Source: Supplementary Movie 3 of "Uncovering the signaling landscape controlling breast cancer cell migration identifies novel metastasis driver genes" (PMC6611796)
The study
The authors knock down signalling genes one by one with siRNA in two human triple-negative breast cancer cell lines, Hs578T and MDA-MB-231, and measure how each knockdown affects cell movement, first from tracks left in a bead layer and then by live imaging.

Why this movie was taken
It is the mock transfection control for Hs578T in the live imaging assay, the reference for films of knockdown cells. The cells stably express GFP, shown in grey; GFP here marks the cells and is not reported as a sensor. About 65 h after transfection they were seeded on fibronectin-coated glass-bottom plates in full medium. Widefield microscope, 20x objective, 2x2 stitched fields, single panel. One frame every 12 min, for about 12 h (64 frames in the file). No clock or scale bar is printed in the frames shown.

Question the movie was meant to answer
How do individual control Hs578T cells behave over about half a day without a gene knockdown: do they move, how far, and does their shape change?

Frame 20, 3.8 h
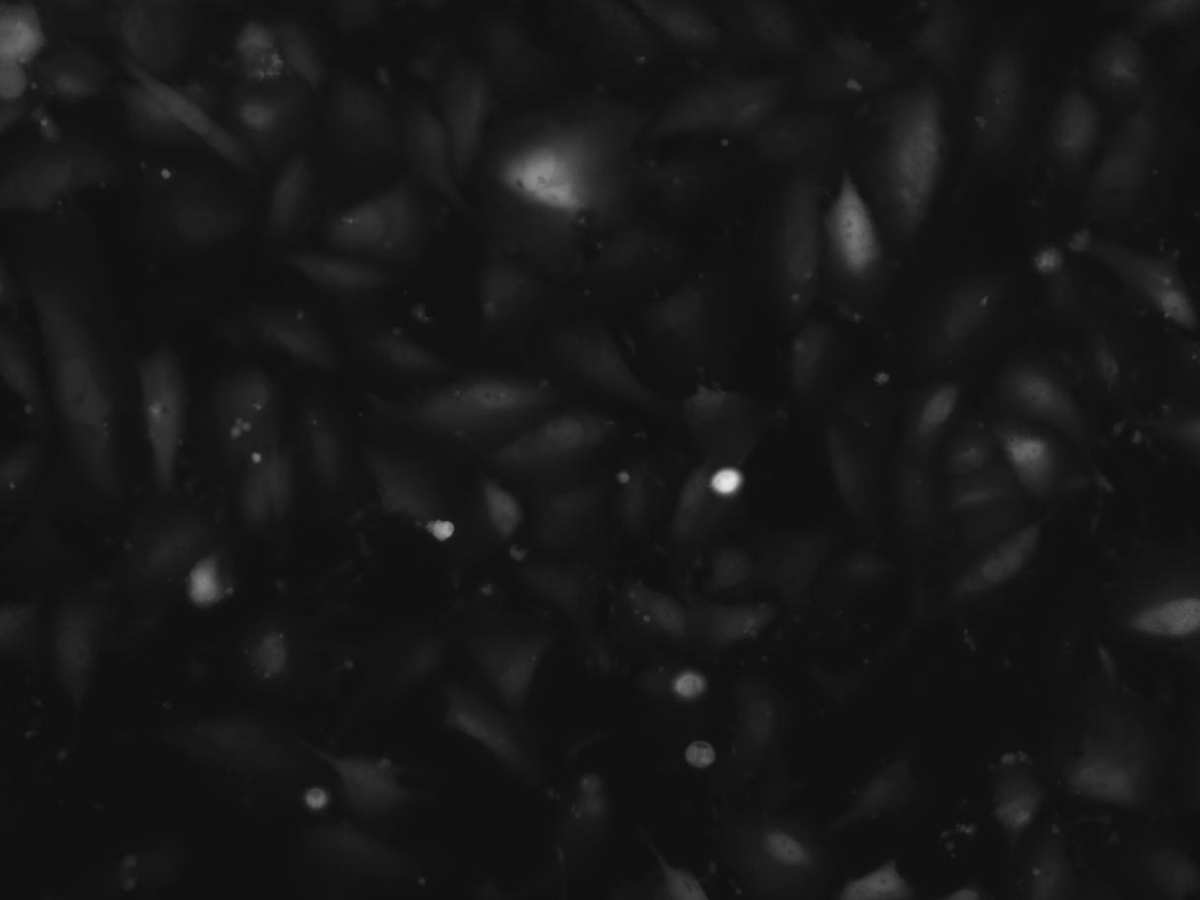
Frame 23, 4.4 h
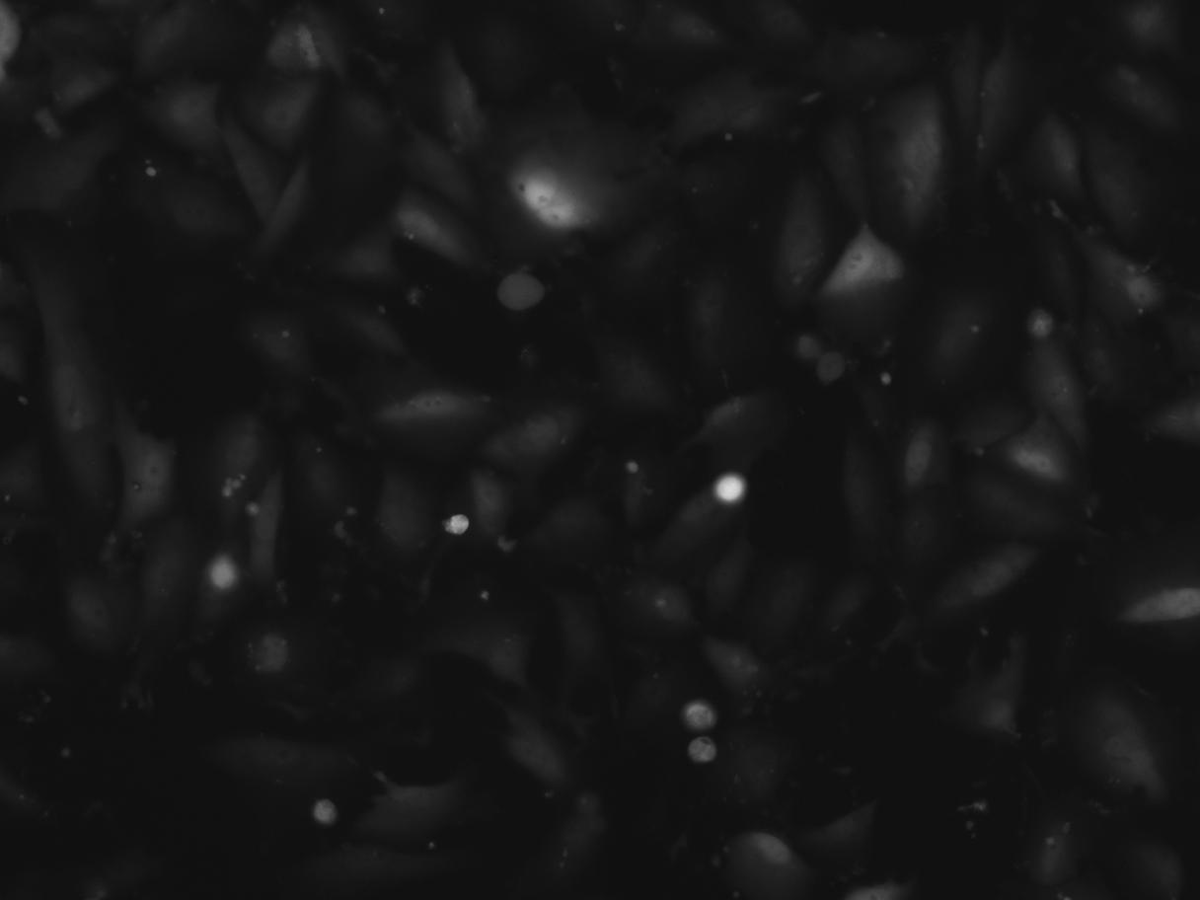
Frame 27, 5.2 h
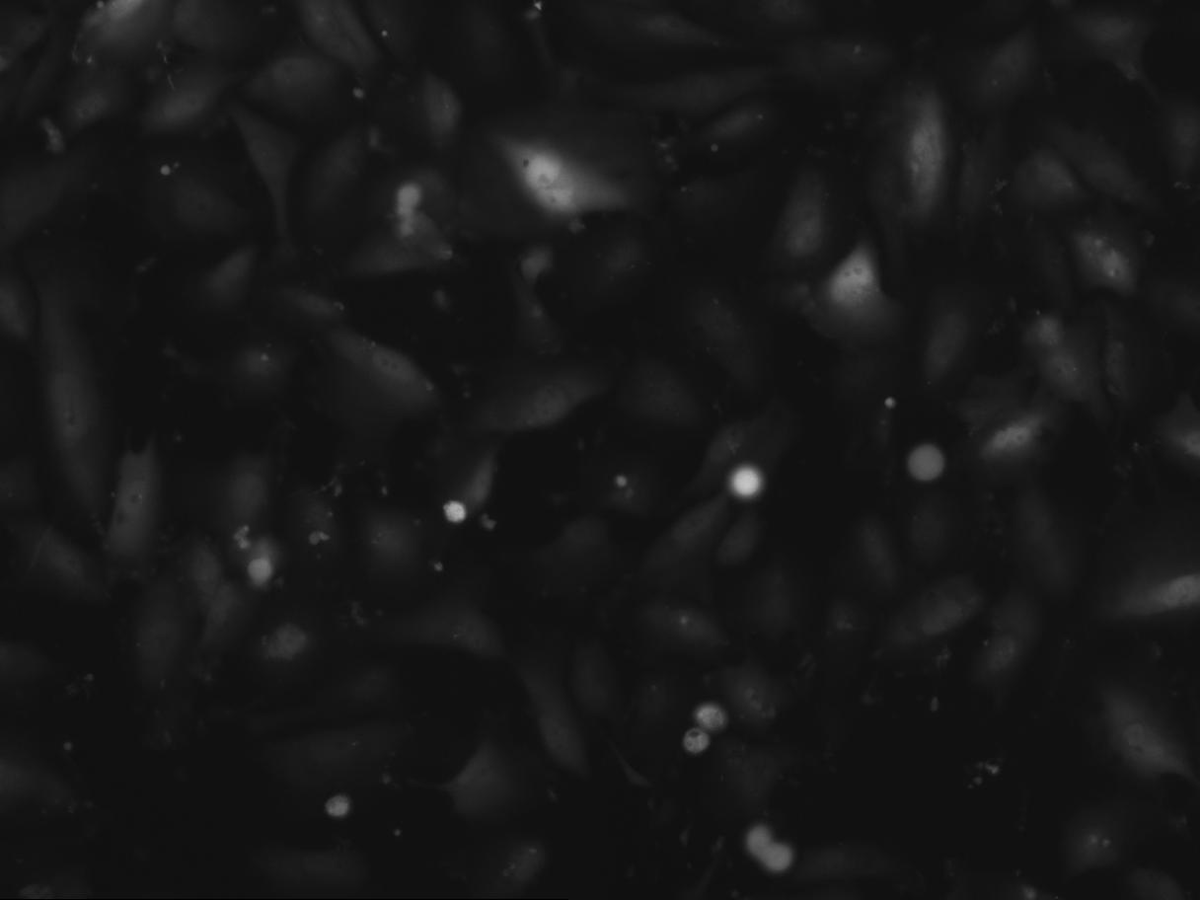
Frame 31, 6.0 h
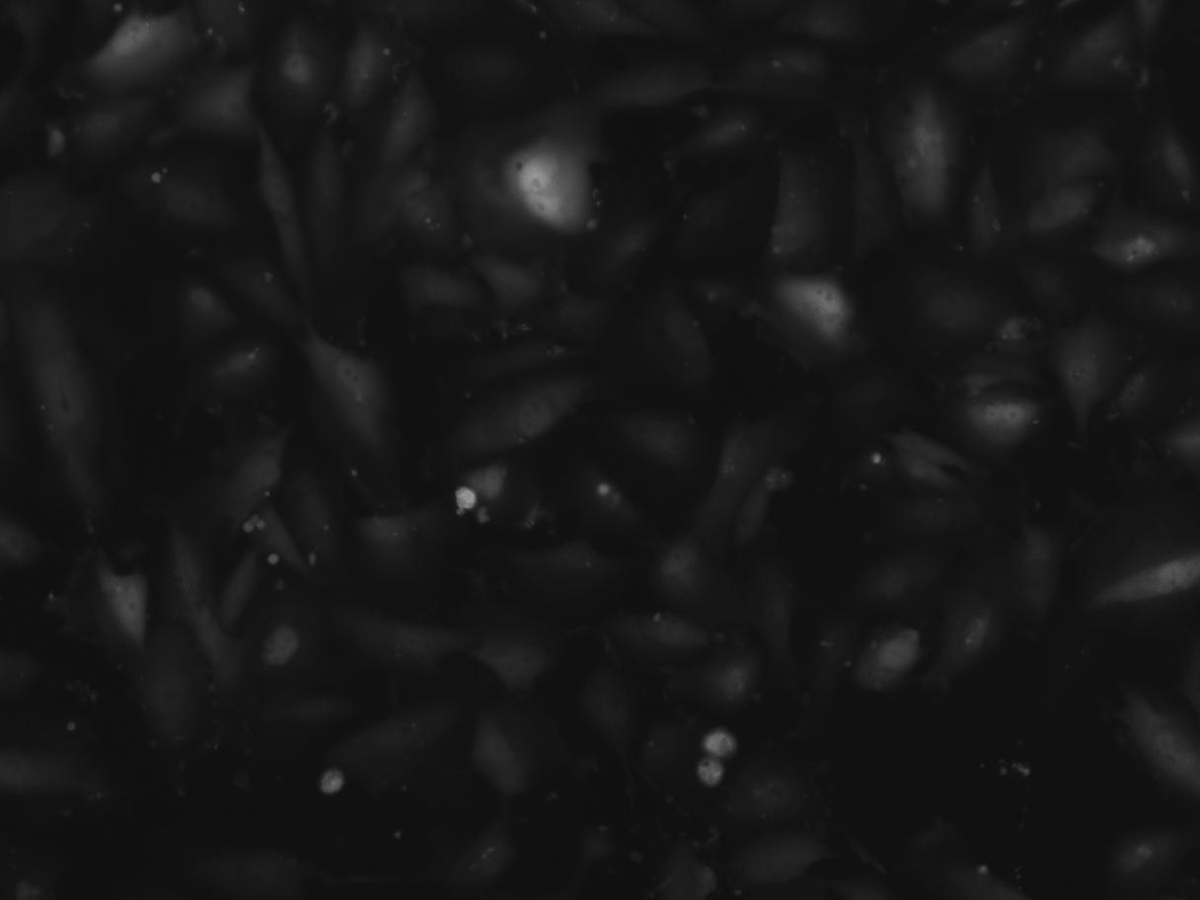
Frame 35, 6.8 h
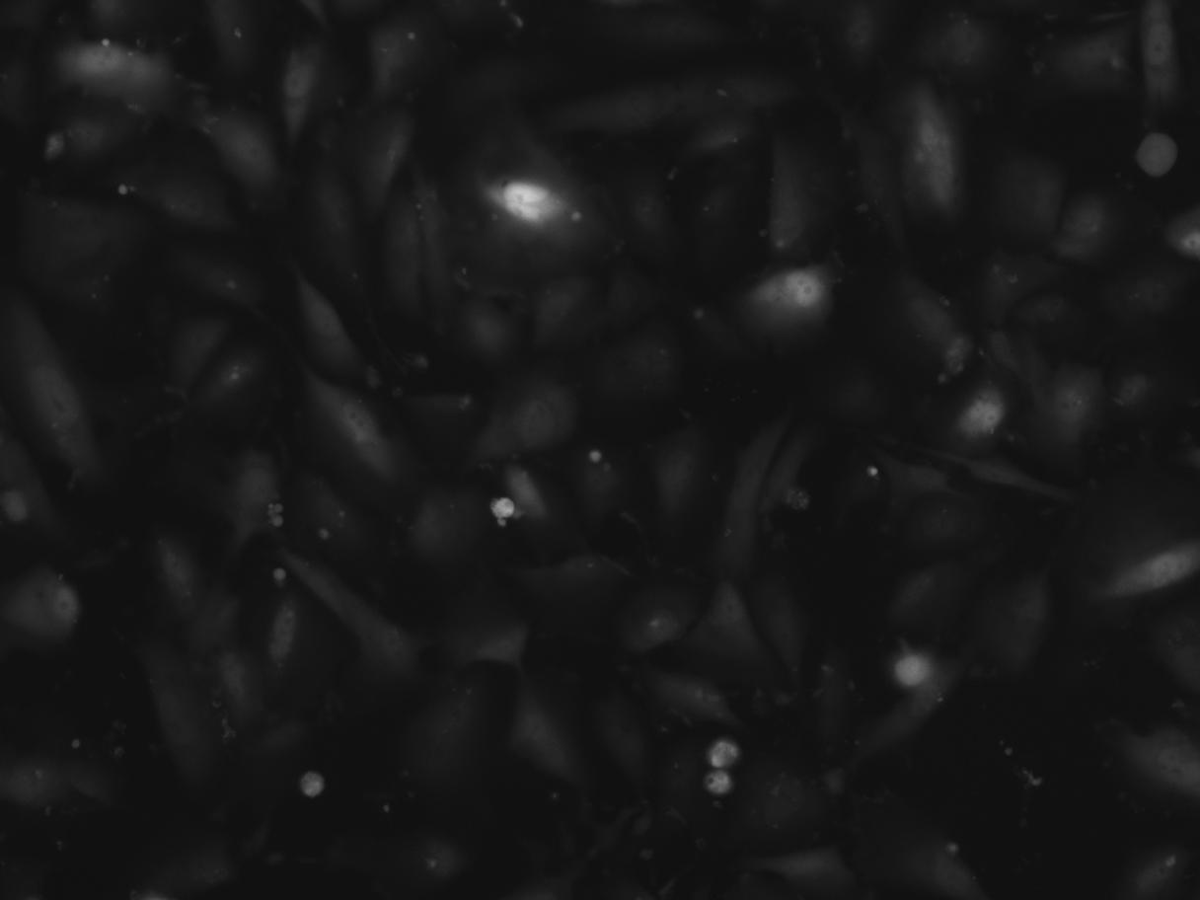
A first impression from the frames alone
Sisters re-adhere at strikingly different times, while a few pairs stay symmetric. Seen: one daughter flattens while the other remains round for over an hour in several pairs (3.6 to 4.8 h on the left; 8.2 to about 9.6 h beside the brightest cell; 9.6 to 11.4 h at the left edge), and followed slow sisters generally spread later. The migrant's daughters instead stay round together and respread nearly together. The pair appearing at 8.2 h also looks unequal in projected size. Established: a tilted spindle can leave one daughter off the substrate. Inference: division tilt or crowding under the upper daughter delays its landing. The presence of both modes under the same conditions offers an internal comparison.

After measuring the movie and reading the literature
Some sister cells land late after division
In one control film of dividing breast cancer cells, 18 of 28 sister pairs flattened within about 12 minutes of each other, but in 6 of 28 one sister stayed round for 0.8 to more than 2 hours longer, a pattern already described in cells with an active Ras gene; the cause was not tested here.

When an adherent cell divides it rounds up, splits, and its daughters spread back onto the dish. The first reader saw pairs here in which one daughter flattened while the other stayed a ball.

That is real in 6 of 28 divisions followed in this one field. At the left, one sister was flat about 1.0 h before the other; beside the brightest cell the gap was about 1.4 h; at the left edge about 1.8 h. Three more were found, one still round at the end, over 2 h after division. The lower-right pair differs by only 0.4 h. The bright migrant's daughters do respread together. But near-synchrony is the rule: 18 of 28 pairs flattened within one 12-min frame of each other.

The proposed cause, division tilt or crowding, could not be tested directly: there is one widefield plane, no spindle marker and no inhibitor. The reader's own refuter came out against it. Re-pairing daughters at random gives the same mean lag (2.09 against 2.04 frames, p = 0.71) and about as many long lags. That test is weak, because tilt also gives one fast and one slow sister. A post hoc excess of exactly synchronous pairs (12 against 6.8, p = 0.014) is the only hint against independence. The projected length and shape of the new pair, and the free space round the mother, did not predict lag.

In favour, slow daughters overlap flattened cells: their surroundings are brighter than those of metaphase mothers (6.3 against 2.2 grey levels, p = 0.0007). Five of six exceed the mothers' upper quartile; the left-edge daughter does not. The flattened sister is necessarily near, so this shows overlap, not height. Three of six slow sisters were seen to become spread cells; the fate of the others is not settled. The unequal size at 8.2 h coincides with unequal focus. Scoring was by eye, unblinded.

Elsewhere, 1 of 3 mock MDA-MB-231 divisions behaved likewise and 0 of 4 after integrin knockdown; three other films were not testable.

The source text, Fig. 3 and the supplements searched do not report it. The phenomenon is published: active HRas makes MCF10A sisters respread asymmetrically after tilted division, reversed by MEK inhibition, and uneven daughter adhesion was quantified in ASK1-depleted HeLa cells. Hs578T is recalled to carry mutant HRAS, unchecked here. What remains is a count in one field: a plausible ordinary case, cause unassigned.

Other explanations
1. Daughters respread independently, a minority (about 6 of 56) being slow for any reason: about 30%. For: shuffled pairing gives the same mean lag and about as many long lags (4.8 expected, 6 seen). Against: post hoc excess of zero-lag pairs (p = 0.014), and overlap with neighbours in 5 of 6.
2. Crowding sets the delay: about 10%. For: slow cells overlap other cells. Against: free area round the mother does not differ (p = 0.54).
3. Unequal division, or a sick or dying slow sister: about 7%. For: the f42 pair looks unequal, and the f52 sister never lands in the film. Against: 3 of 6 slow sisters (f19, f43, f49) are seen to become spread cells; f42's sister stops being round but was not followed further, f58's loses its ball shape only in the last frame, f52's is censored. So for 3 of 6 this rival stays open.
4. Artefact (confusion with floating dead bodies, focus, 12-min sampling): about 3% for the set. Two ambiguous events beside long-lived round dead-looking bodies were excluded.

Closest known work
Nearest: PMC7614879 (opened). HRas-V12 in MCF10A makes sisters respread asymmetrically (37% of divisions with ratio at least 2) because the spindle is oblique and only one daughter keeps substrate contact; reversed by MEK inhibition. Same: one sister flattens while the other waits. Differs: induced Ras in MCF10A, asymmetry that resolves in interphase, 3D imaging. Left as new: only the count (6 of 28, lags 0.8 to over 2 h) in one Hs578T mock field. Hs578T carrying HRAS G12D and MDA-MB-231 KRAS G13D is recalled, not confirmed here (search in a check did not settle it).
PMC5048754 (opened): 'uneven timing of daughter cell adhesion to the substratum' quantified in ASK1-depleted HeLa, n=10 per group. Same readout, other cell line and cause.
PMC7758162 (opened): in IP3-receptor knockout HEK cells a tilted plate leaves only one daughter attached.
PMC4949487, PMC4323648, PMC4786777: abstracts only. PMC1829369 (2007): tried, not in the open collection.

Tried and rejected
Pair length and aspect ratio as tilt proxies, free area and surrounding brightness as crowding proxies: no relation to lag. Lags wider than independence: not found. Unequal daughter size at 8.2 h: confounded by focus. Events at f45 (771,814) and f52 (640,797): excluded as ambiguous. Ring test: f49 does not stand out. siITGB1 comparison: four divisions only. The division detector returns many non-mitotic bright cells, so finding none in the siPRPF4B and siMXD1 films says little. Blind rescoring and a jitter test of the zero-lag excess were not done.

